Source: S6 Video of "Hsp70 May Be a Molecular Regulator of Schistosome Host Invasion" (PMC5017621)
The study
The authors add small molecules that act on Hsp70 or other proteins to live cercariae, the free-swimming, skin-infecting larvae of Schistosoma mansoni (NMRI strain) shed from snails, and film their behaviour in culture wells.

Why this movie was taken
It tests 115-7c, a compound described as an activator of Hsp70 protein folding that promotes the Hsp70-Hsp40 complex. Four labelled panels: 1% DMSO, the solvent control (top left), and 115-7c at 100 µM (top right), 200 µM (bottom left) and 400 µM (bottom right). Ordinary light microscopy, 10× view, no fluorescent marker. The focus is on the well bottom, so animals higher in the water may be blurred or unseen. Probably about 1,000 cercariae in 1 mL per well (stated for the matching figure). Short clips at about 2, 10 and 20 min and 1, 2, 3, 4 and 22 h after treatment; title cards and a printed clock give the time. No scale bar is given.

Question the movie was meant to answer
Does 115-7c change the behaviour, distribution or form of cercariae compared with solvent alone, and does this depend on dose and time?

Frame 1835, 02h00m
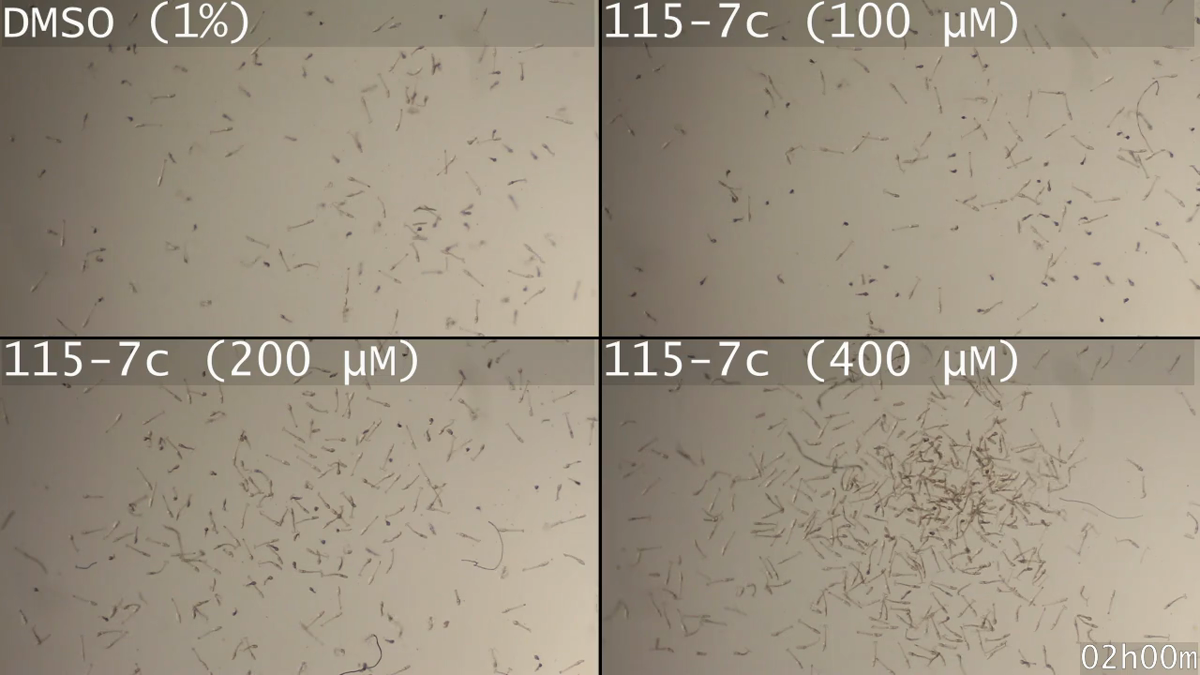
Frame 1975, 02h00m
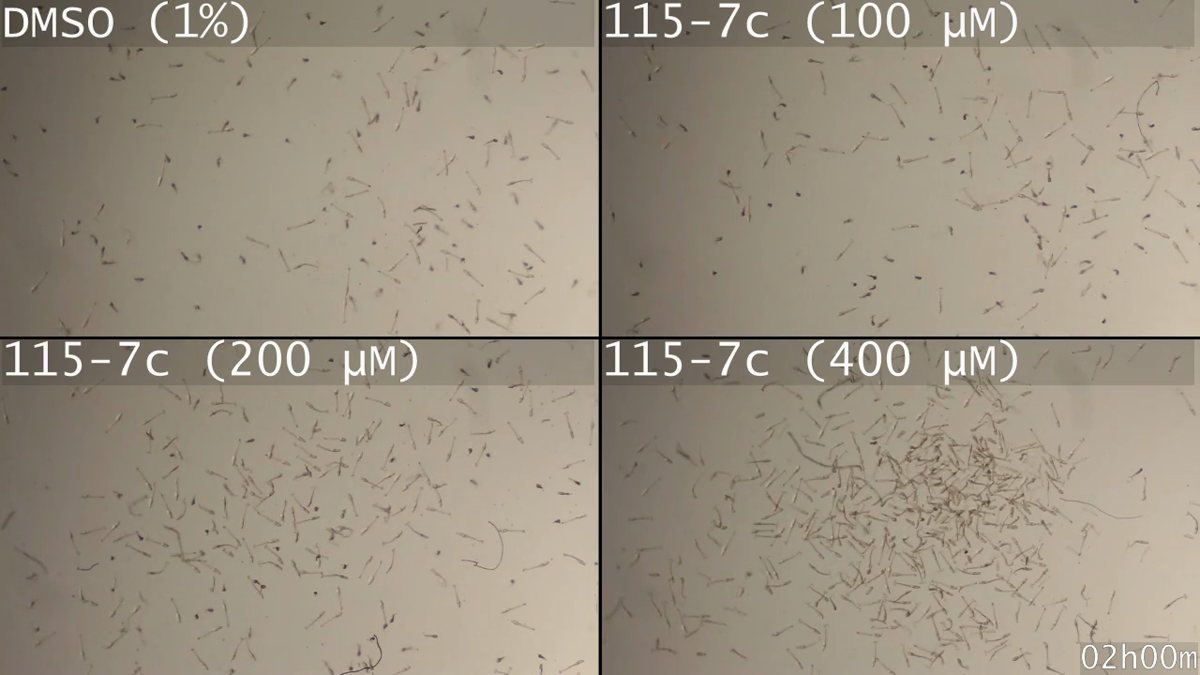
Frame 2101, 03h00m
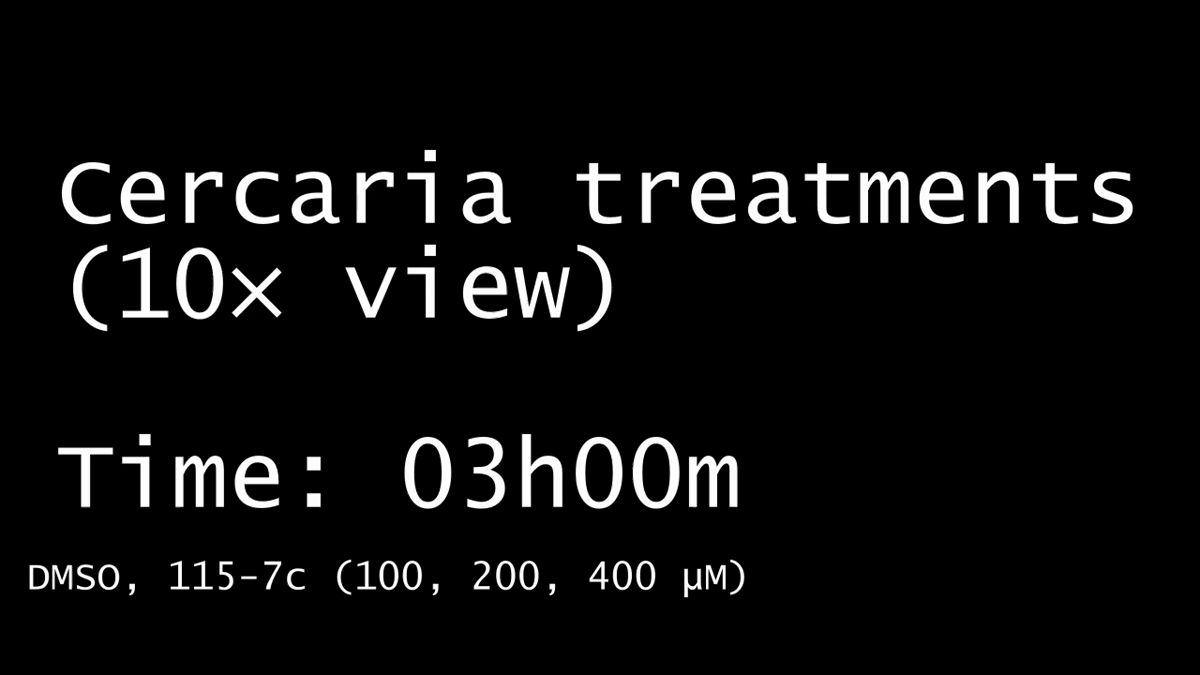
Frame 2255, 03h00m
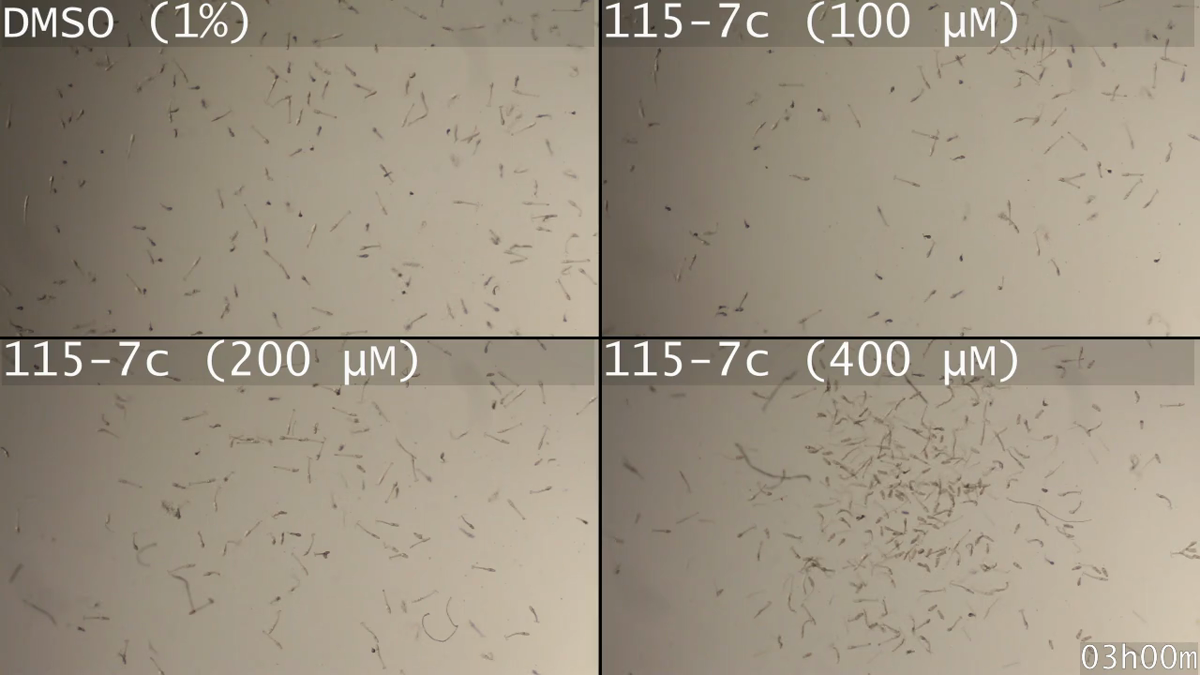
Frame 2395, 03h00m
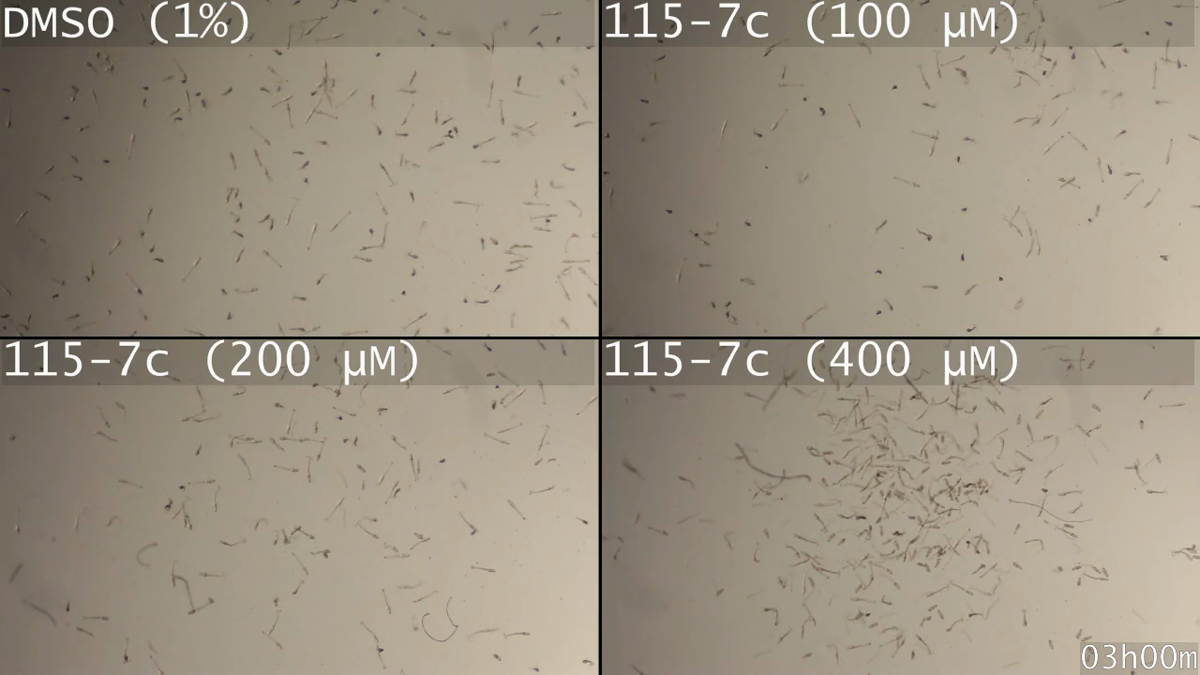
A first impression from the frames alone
Probable tail loss without skin begins hours before complete immobility. Seen: short, pale spindles with no visible tail outnumber those in other wells from 2 h and become common by 3 to 4 h, while the core still rearranges and many neighbours keep their tails. They keep length and place through clips, which a tilt would not. Established: tail shedding normally follows skin cues. Inference: 115-7c may trigger part of the transformation programme in a subset, or the body-tail junction may be failing. The mixture within one well suggests that larvae differ in sensitivity.

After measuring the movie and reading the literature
Some larvae lose tails hours before all stop
In the one well per movie given the highest dose of an Hsp70-activating compound, some schistosome larvae had lost their tails by 3 to 4 hours without any skin, in 2 of 2 movies, but whether they shed them actively or were failing is untested.

First, what could not be tested: no 40x clip, viability dye or surface marker exists for 115-7c in these movies, so the cause of the tail loss is open. Each movie also has one well per dose.

A cercaria normally gives up its tail when it meets skin. The first reader saw short tailless bodies at 400 µM hours before everything stopped. They are there. Upright swimmers also look short, so I counted pale, in-focus bodies of body length that stayed put through the clip. The 400 µM well had 0, 13, 14 and 21 at 1, 2, 3 and 4 h; DMSO had 0, 1, 1 and 2. At 1 h the well was already as crowded, so crowding does not make them. Loose pale tails lie beside the bodies. About 3 of 13 at 2 h may still carry a faint tail, fewer later. The method finds the known case, PES (77 and 101 per frame at 3 and 4 h).

It repeats in the one other movie with this compound, S8, with 20 and 35 per frame at 3 and 4 h against 5 and 7 in DMSO; at 2 h S8 shows no rise. The safe claim is therefore 3-4 h, at 400 µM. The 200 µM well was not above DMSO in raw counts (14 against 16), with 6 against 2 persistent, so a graded dose effect is not shown.

Is it transformation or failure? The likeness to PES and the paper's statement that praziquantel kills without tail loss favour transformation-like shedding. By eye MKT-077 larvae also mostly keep tails. But the counts in those killing controls were not zero: 24 and 20 in 500 µM MKT-077 against 12 and 13 in water, and 12 in praziquantel; they are unreliable, yet they do not support the exclusion. Many tailless bodies were still, 24 of 39 at 4 h here and 20 of 36 in S8, against 0 of 2 and 0 of 6 tailed ones. Tailless PES bodies flex at 40x, yet look still at 10x by 3-4 h. I put shedding at about 50% and failure at 40%. Differing sensitivity among larvae is possible; mere staggered timing would look the same.

The paper already reports that 115-7c brings larvae down by 2 h and that most lose their tails by 22 h; Fig 3E shows 2 h only. The nearest work opened is that paper; PMC5351870 covers other inducers. Only the earlier onset and the counts are left as new, a small refinement.

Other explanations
1. Toxicity: the body-tail junction fails in paralysed or dying larvae, about 40%. For: still tailless bodies, complete stillness at 22 h (15 of 15), strongest only at 400 µM. The classifier also gave 24 and 20 in 500 µM MKT-077 at 3 and 4 h against 12 and 13 in water, and 12 and 12 in praziquantel at 4 and 24 h against 1-2 and 6 in water and ethanol; dye and curled bodies make these unreliable, but they do not exclude some tail loss in poisoned larvae. Against: by eye those larvae mostly keep tails, and the paper says so for praziquantel. Stillness at 10x is weak evidence of death, since PES bodies are still too (73% and 96% at 3 and 4 h).
2. Tilted, folded or faint-tailed intact larvae as the whole account: about 5%. For: a minority do show a faint line. Against: persistence, 21 against 2; free tails.
3. More larvae on the bottom give more false positives: under 5%. Against: at 1 h the well is as crowded (100 clumps against 79 at 4 h) with 0 persistent. For: the S8 background was 14-15 at 40 min to 1 h.
4. Ageing or solvent: under 5% at 4 h. It may contribute at 22 h, where DMSO also rises.

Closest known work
Nearest, opened: PMC5017621, the source. Same compound, larva and skin-free tail loss, stated for 22-24 h. Left as new: only the earlier onset (3-4 h, visible in the authors' own movie) and a count. 
Opened: PMC5351870, Trichobilharzia regenti. Tail detachment accompanies transformation; cites linoleic acid, lectins, praziquantel and calcium ionophore as artificial inducers of gland emptying. Differs: no 115-7c or Hsp70 compound. 
Not opened (search text only): PMC4117452, Hsf1 in acetabular glands; PMC3597483, skin- against mechanically transformed larvae. 
Seven searches showed no other paper on 115-7c and cercariae; they match titles and abstracts only.

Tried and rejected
Length alone: short objects are 30-63% of isolated objects at 2 min to 4 h in every well because upright larvae look short. Tailless-to-long ratio: too few isolated tailed larvae (2-9 per frame) for a fraction. 
Tracks: 91 tracks at 2-4 h in the 400 µM well, 1 moved over 3 px, length varied about 3%. This is biased to still bodies because linking allows under 3.5 px per step, so it is not used as proof of stillness. 
Unbiased by tracking, still tailless candidates: 10 of 21, 14 of 31, 24 of 39 at 2, 3, 4 h; S8 7 of 17 and 20 of 36 at 3 and 4 h, against isolated tailed larvae 1 of 12 and 0 of 6. Overlap with moving neighbours lowers the still share. The S8 24 h and S8 PES lines of that run were not produced. In 50 µM PES, 0 of 27 candidates were still at 3 h; these may include tailed animals. 
A first pooled run gave no output and was redone. MKT-077 counts rejected as unreliable but reported.

